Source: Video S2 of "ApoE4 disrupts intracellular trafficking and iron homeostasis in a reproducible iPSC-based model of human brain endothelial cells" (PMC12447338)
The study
The authors differentiate human induced pluripotent stem cells into brain endothelial-like cells (iCE-BECs) and ask whether the Alzheimer risk variant ApoE4, compared with ApoE3 in isogenic lines, affects transport inside these cells.

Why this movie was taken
It is part of a live-imaging comparison of endosome behaviour in the two genotypes, including the formation of sorting tubules. The cells here are probably homozygous ApoE4 iCE-BECs of isogenic pair 1 (BIONi037-A4). They were incubated for 3 h with 25 µg/mL transferrin-Alexa Fluor 488 (green), which reports transferrin taken up by the cells. Single panel, widefield microscope, 100× objective. The movie has 97 frames; the printed clock runs from 00:00 to 00:59 s, so about 0.6 s per frame. Scale bar 10 µm.

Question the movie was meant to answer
How do transferrin-containing structures move and change shape over one minute, and do tubules form from them and, if so, how often?

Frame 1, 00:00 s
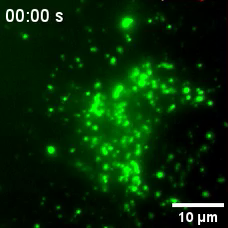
Brain endothelial cells take up iron-loaded transferrin through the transferrin receptor, which clathrin-coated vesicles carry into early endosomes. From other work, acidification there releases the iron while transferrin stays receptor-bound. Sorting machinery then draws membrane into narrow tubules, which pinch off and carry the receptor back to the surface, directly or via recycling endosomes near the nucleus. In barrier endothelium, some cargo instead crosses to the brain side. Microtubule motors move these compartments and help pull the tubules. The movie probes that sorting step, probably in ApoE4 cells; alone, it cannot show a genotype effect.

After 3 h of uptake, transferrin has probably filled the whole endocytic circuit, so the label does not give a compartment's age or identity. Transferrin endosomes crowd the middle of the field, probably the perinuclear region of one cell, while sparser, mostly round ones lie in the periphery and perhaps in neighbouring cells. The haze among the crowded endosomes is probably out-of-focus label in thicker cytoplasm. Several central structures are elongated, up to about 3 µm, but they could be tubules, stretched endosomes or touching vesicles that widefield cannot separate. Only an extension or scission over the coming seconds would establish tubule formation.

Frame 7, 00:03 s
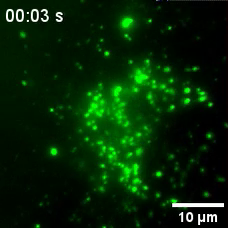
The endothelial cell is moving some transferrin endosomes in bursts while holding most of them in place, typical of motors that pull only intermittently. One endosome above the crowded region runs about 1.7 µm outward, mostly within the first two seconds at roughly 1 µm/s, then nearly stops. That is too fast and directed for diffusion, so a microtubule motor is probably pulling it. The largest lower-left body instead creeps about 0.6 µm, and the endosomes at the far right barely shift.

The 3 µm streak on the upper right breaks into separate spots at about 2.5 s, the first scission candidate. A small piece lies just beyond it at 3.1 s, and at 3.7 s a two-lobed body lies about 5 µm out, beside an endosome that has rested there from the start. The implied 3–5 µm/s is fast for a motor-driven carrier. A tubule cut into pieces would behave this way, but so would a row of vesicles dispersing along one track.

The elongated mass left of the centre loosens into separate round endosomes, favouring touching vesicles there. No tubule outgrowth is established yet.

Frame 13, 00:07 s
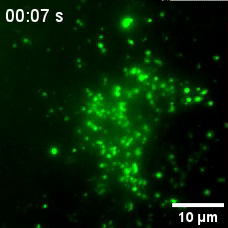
The endothelial cell now shows its transferrin endosomes elongating, parting and reversing, as expected if motors pull on deformable membrane, though none draws out a lasting thin tubule. The piece that left the upper-right streak pauses beside the resting endosome, then runs on about 3.5 µm in two seconds and slows. As it departs at about 5 s, a faint tail roughly 2.5 µm long stretches back to the resting endosome, which stays behind, dimmer, once the tail is gone. Membrane drawn out between the two and then broken would look like this, but so would motion blur after a brief contact.

At the upper edge of the perinuclear crowd, a round endosome lengthens around 6 s and by 7 s appears as two beads about 1.5 µm apart. This is another scission candidate, but a second vesicle sliding past would look the same. The bright mass beneath it spreads into a chain of endosomes, more likely a cluster loosening than one compartment dividing.

The earlier outward runner advances again, backs up and then appears double, consistent with opposing kinesin and dynein pulls. Below the large uppermost body, two small endosomes become one spot, through fusion or overlap.

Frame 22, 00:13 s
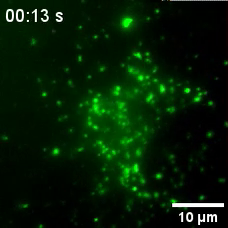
The endothelial cell is now bringing transferrin endosomes together as well as spreading them apart, which fits motor-driven encounters that may end in docking or fusion. The endosome beneath the large uppermost body travels about 1.6 µm toward the perinuclear crowd, mostly between 8 and 10 s and probably on dynein, then almost pauses until 12 s. A short rod appears beside it, and by 12 s the two form a bent, tailed structure that turns compact by 13 s. Because the rod first appeared separate, its joining is likelier than tubule outgrowth, though fusion and overlap look alike here.

The runner to its left, double a moment ago, becomes a short rod and runs about 3 µm farther outward by 8.6 s, at roughly 2.5 µm/s. It then stops and is lost after 10 s, probably by leaving focus.

The scission candidate's two beads drift between about 1 and 2 µm apart without steadily separating, so nothing confirms a split. The chain beneath them draws together near 9 s and loosens again, supporting a cluster rather than one dividing compartment. Beyond the crowd's left edge, more small endosomes become distinct, perhaps outbound carriers, though some may simply have entered focus. No clear tubule has formed.

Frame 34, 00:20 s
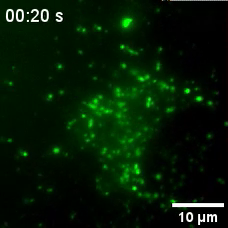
The endothelial cell now draws out its thinnest candidate yet for a sorting tubule. Just outside the crowd's upper edge, a compact, bent transferrin endosome spreads at about 13.5 s into a faint, changing network. From 16 s the signal forms a thin, arched structure about 3 µm long, breaks up again at 17–18 s, and at 20 s looks like a bright bead followed by a narrow, curved strand. A motor pulling membrane from an endosome would produce this shape, but at 19 s it resolves into beads, so vesicles lined up on one microtubule remain possible. No piece clearly pinches off.

Below it, a bright endosome leaves a dimmer neighbour, moves nearly 3 µm outward in just under two seconds, then stalls and drifts back about 1.3 µm, again suggesting opposing motors.

On the crowd's left side, the bright cluster spreads from about 16 s into a beaded, oblique streak about 5 µm long by 19–20 s. Its vesicles have probably aligned along a shared track, though tubular connections between them cannot be excluded.

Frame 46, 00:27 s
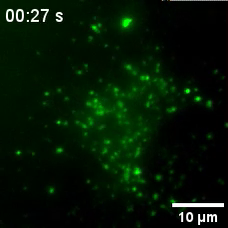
The endothelial cell now gives a strong sign of tubule scission. The bead and curved strand above the crowd part at about 21 s. The bead stays put while two dim, elongated transferrin fragments separate from it. The outer one heads toward the crowd's right shoulder at up to about 2.7 µm/s, stops some 6 µm from the bead by 22–23 s, and then blends with a brighter endosome there. A stretched tubule cut by scission machinery would behave this way, but so would vesicles running off from a neighbour they were never joined to.

The bead rests until 25 s and then probably leaves in the opposite direction. At 26 s it has a tail trailing back toward its former site, and by 27 s a compact group lies about 6 µm from that site. That implies roughly 3.3 µm/s, and about 4.5 µm/s in the first step, fast for microtubule motors; the tail may be drawn-out membrane or motion blur.

The crowd's left-hand streak regroups into a clump, favouring aligned vesicles over a lasting tubule. Below it, a rod brightens at 21 s as a nearby bead apparently joins it, then compacts and later disperses, so overlap is likelier than lasting fusion.

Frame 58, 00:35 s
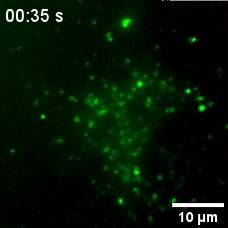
The endothelial cell spends this interval carrying transferrin endosomes both outward and inward, and no sorting tubule clearly extends. The bead that left the strand runs about 2 µm past the group near the uppermost body, turns at 28 s and is back among its neighbours by 30 s. From about 32 s part of this group travels roughly 3 µm back toward the crowd as a short string of beads, while one bead stays behind. That favours several separate vesicles and weakens the earlier tubule reading.

Left of the crowd, a bead leaves its close neighbour and moves about 3 µm outward, most of it in little more than a second, before stalling. Below it, the larger endosome moves about 3 µm outward by 32 s, pauses, and after 33 s returns faster, dimmer and more elongated. Kinesin and dynein alternating on one carrier would explain this; from other work, vesicles carrying both motors run, pause and reverse without added regulators (PMC10662051). The stretching may be blur or defocus.

At the crowd's upper edge, two beads become one bright endosome, by fusion or overlap. Beyond its right shoulder, an endosome that becomes visible around 30 s moves outward about 6 µm, slowing from roughly 2.5 to 0.5 µm/s; its origin is unclear.

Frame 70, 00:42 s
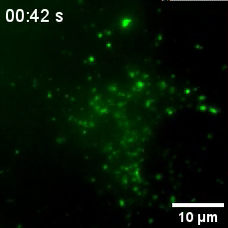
The endothelial cell now gives a fresh sorting-tubule candidate at the bottom of the crowd. A compact, bright transferrin endosome stretches from about 39 s and by 41–42 s is a thin, slightly curved strand roughly 2.5–3 µm long, still bright near its upper end. It lengthens without leaving its site, which fits a motor drawing membrane from an anchored endosome. A dim line already lay along the lower part of this path before the stretching began, however, so a neighbouring structure may supply part of the strand. No scission is seen.

Left of the crowd, separate endosomes become linked by a beaded line about 5 µm long within the last second or so. Given the earlier streak there, vesicles sharing a track are likelier than one tubule. Farther out, the bead that had run outward now returns about 3 µm and is lost after 38 s, while the larger endosome below turns outward again from about 40 s, so both reverse.

At the crowd's upper-left edge, an endosome creeps until about 40 s, then runs outward at 1–2 µm/s, probably on kinesin; its brightening may be a focus change. Meanwhile, an endosome at the far right travels about 4 µm inward, slowing to within about 2 µm of a larger one, so contact is not yet shown.

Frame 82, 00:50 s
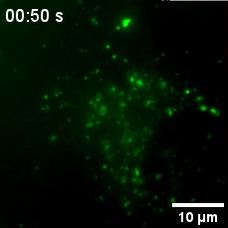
The endothelial cell lets its latest sorting-tubule candidate go without clear scission. The strand at the bottom of the crowd fades and shortens from about 44 s and is a compact transferrin endosome by 46–47 s. Membrane recoiling after a motor lets go would do this, though aligned vesicles drifting apart remain possible.

At the far right, the inbound endosome comes against the larger one at 45–47 s, the pair about 1.3 µm apart, then backs off again, so they touched or nearly touched without lasting fusion. From 47 s it carries a dim lobe about 1 µm long on its outer side, which could be a short tubule or a trailing vesicle.

Left of the crowd, the beaded streak gathers into one rounded mass by 46 s, then reopens as separate endosomes after 47 s, again favouring vesicles on a shared track. Below it, the larger endosome runs about 3 µm outward by 45 s, pauses, then returns roughly 1.5 µm after 47 s, repeating the probable kinesin–dynein alternation.

Above the crowd, the recent outward runner bends at 44 s, then reverses, retracing about 4 µm at up to 2.5 µm/s and dimming by 46 s. Dynein probably takes over; the dimming may be lost focus or shed cargo.

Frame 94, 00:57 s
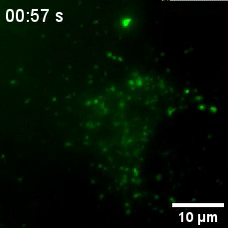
The endothelial cell brings separate transferrin endosomes into a row that holds for several seconds, again without clear tubule outgrowth. Above the crowd, one bead travels about 2 µm inward between 50 and 52 s, then backs up slightly as another closes in. From 54 s three beads hold a line just over 2 µm long. They arrived separately, so they probably share a microtubule or are tethered, though contact or fusion cannot be excluded.

Below the crowd's left side, the larger endosome pauses until 51 s, then returns about 4 µm inward by 56 s, most quickly at first, and slips back slightly. That fits dynein regaining control. The left-hand peripheral group disperses, and endosomes become distinct up to about 5 µm farther out. Kinesin may have carried them, but they cannot be traced.

Inside the crowd's left edge, the large rounded mass dims and loosens after 55 s, again favouring a cluster. At the far right, the endosome keeps its dim outer lobe until about 53 s and compacts by 55 s. A short tubule drawn back into its parent would do this, but a small vesicle merging or leaving focus would too.

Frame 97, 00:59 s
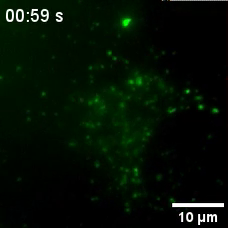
The endothelial cell ends the minute still shuttling transferrin endosomes in both directions, with one more ambiguous tubule candidate. At the crowd's upper-left side, where one bead was evident, several dim spots appear at 58 s. Within a second they resolve into two beads about 2.3 µm apart with a faint bridge that dims by 59 s. A tubule stretched and severed would look like this, but so would separate vesicles entering focus on one track.

Above the crowd, the row loses its third bead, which moves away by about 1.4 µm, trailed by only a faint possible link. Left of the crowd, another endosome runs about 2.3 µm outward, fastest mid-run and probably on kinesin, while the larger one below, after slipping back, edges inward again by about 0.6 µm. At the right shoulder, a bent endosome straightens into a short rod in place, through remodelling or overlap.

Over the minute, then, motor-driven transport is clear, but no tubule formation or scission is proven, so this movie gives no reliable frequency.

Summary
Brain endothelial cells take up transferrin on its receptor. From other work, early endosomes release the iron, then sort the receptor into narrow tubules that return it to the surface, while motors move and stretch these compartments. After 3 h of uptake, this probably ApoE4 cell holds transferrin endosomes in a crowd, probably perinuclear, and in a sparser periphery.

Throughout, most endosomes jiggle or rest while a few run in bursts of about 1–2.5 µm/s, occasionally 4–5 µm/s in a single step, then pause and reverse, probably through intermittent kinesin and dynein pulling. Endosomes also cluster and disperse: a left-hand streak formed by 19–20 s, regrouped by 27 s, re-formed at 42 s and broke up after 47 s. On the upper right, a 3 µm streak broke up at about 2.5 s and a piece apparently ran off. A strand above the crowd formed at 16–20 s and apparently parted at 21 s. Another appeared at the bottom of the crowd at 39–42 s and shortened by 46–47 s. A far-right endosome bore a short lobe at 47–53 s, and a faintly bridged bead pair appeared at 58–59 s. Aligned or passing vesicles could explain each. Transferrin signal fell by about 70% across the cell, probably mainly from bleaching.

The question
The movie answers the question partly. It shows movement clearly: transferrin endosomes make short, directed, reversible runs, for example at 0–2, 8–10, 28–40 and 50–59 s, while many stay nearly still. They also change apparent shape within seconds, elongating, bending and compacting.

It does not settle tubule formation. The best candidates are the streak that broke at 2.5 s and the strand at 16–21 s, both with possible scission. The strand at 39–47 s partly overlies an older dim line, and the lobe and the late pair are weaker. Widefield blur, crowding and 0.6 s sampling leave aligned vesicles possible, and dimming could hide later tubules. The matching movie, at the same scale and frame rate, shows smooth strands several micrometres long, so clear tubules can be resolved this way; none as clear appears here. A handful of candidates is not a reliable frequency, and one field per condition cannot show an ApoE4 effect.

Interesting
1. Mobility appears regional. An endosome in the right-hand arm stays within about 0.3 µm between 0 and 59 s, and some neighbours shift little, whereas many on the left rearrange. Tethering, or tracks that differ between regions, could explain this. I am moderately sure of the difference, not its cause. Tracking with labelled microtubules and a cell-border marker would test it.

2. The large uppermost body stays almost fixed, and its core stays saturated for the whole minute. Its glow roughly halves and its saturated area shrinks, so it does fade, and saturation hides how much. It could be a transferrin-rich, stalled compartment, or an aggregate outside the cell. I am sure of its persistence, unsure of its identity. Surface quenching or acid wash, Rab11 and LAMP1 markers, and shorter exposures would help.

3. The larger lower-left endosome creeps for 27 s, then goes out, in, out and in again over 3–5 µm per leg (28–56 s). Opposing motors may share one carrier. It can be followed with no large gaps, so I am fairly sure of the reversals, though it is dim in places. Faster imaging with dynein or kinesin inhibition would test the cause.

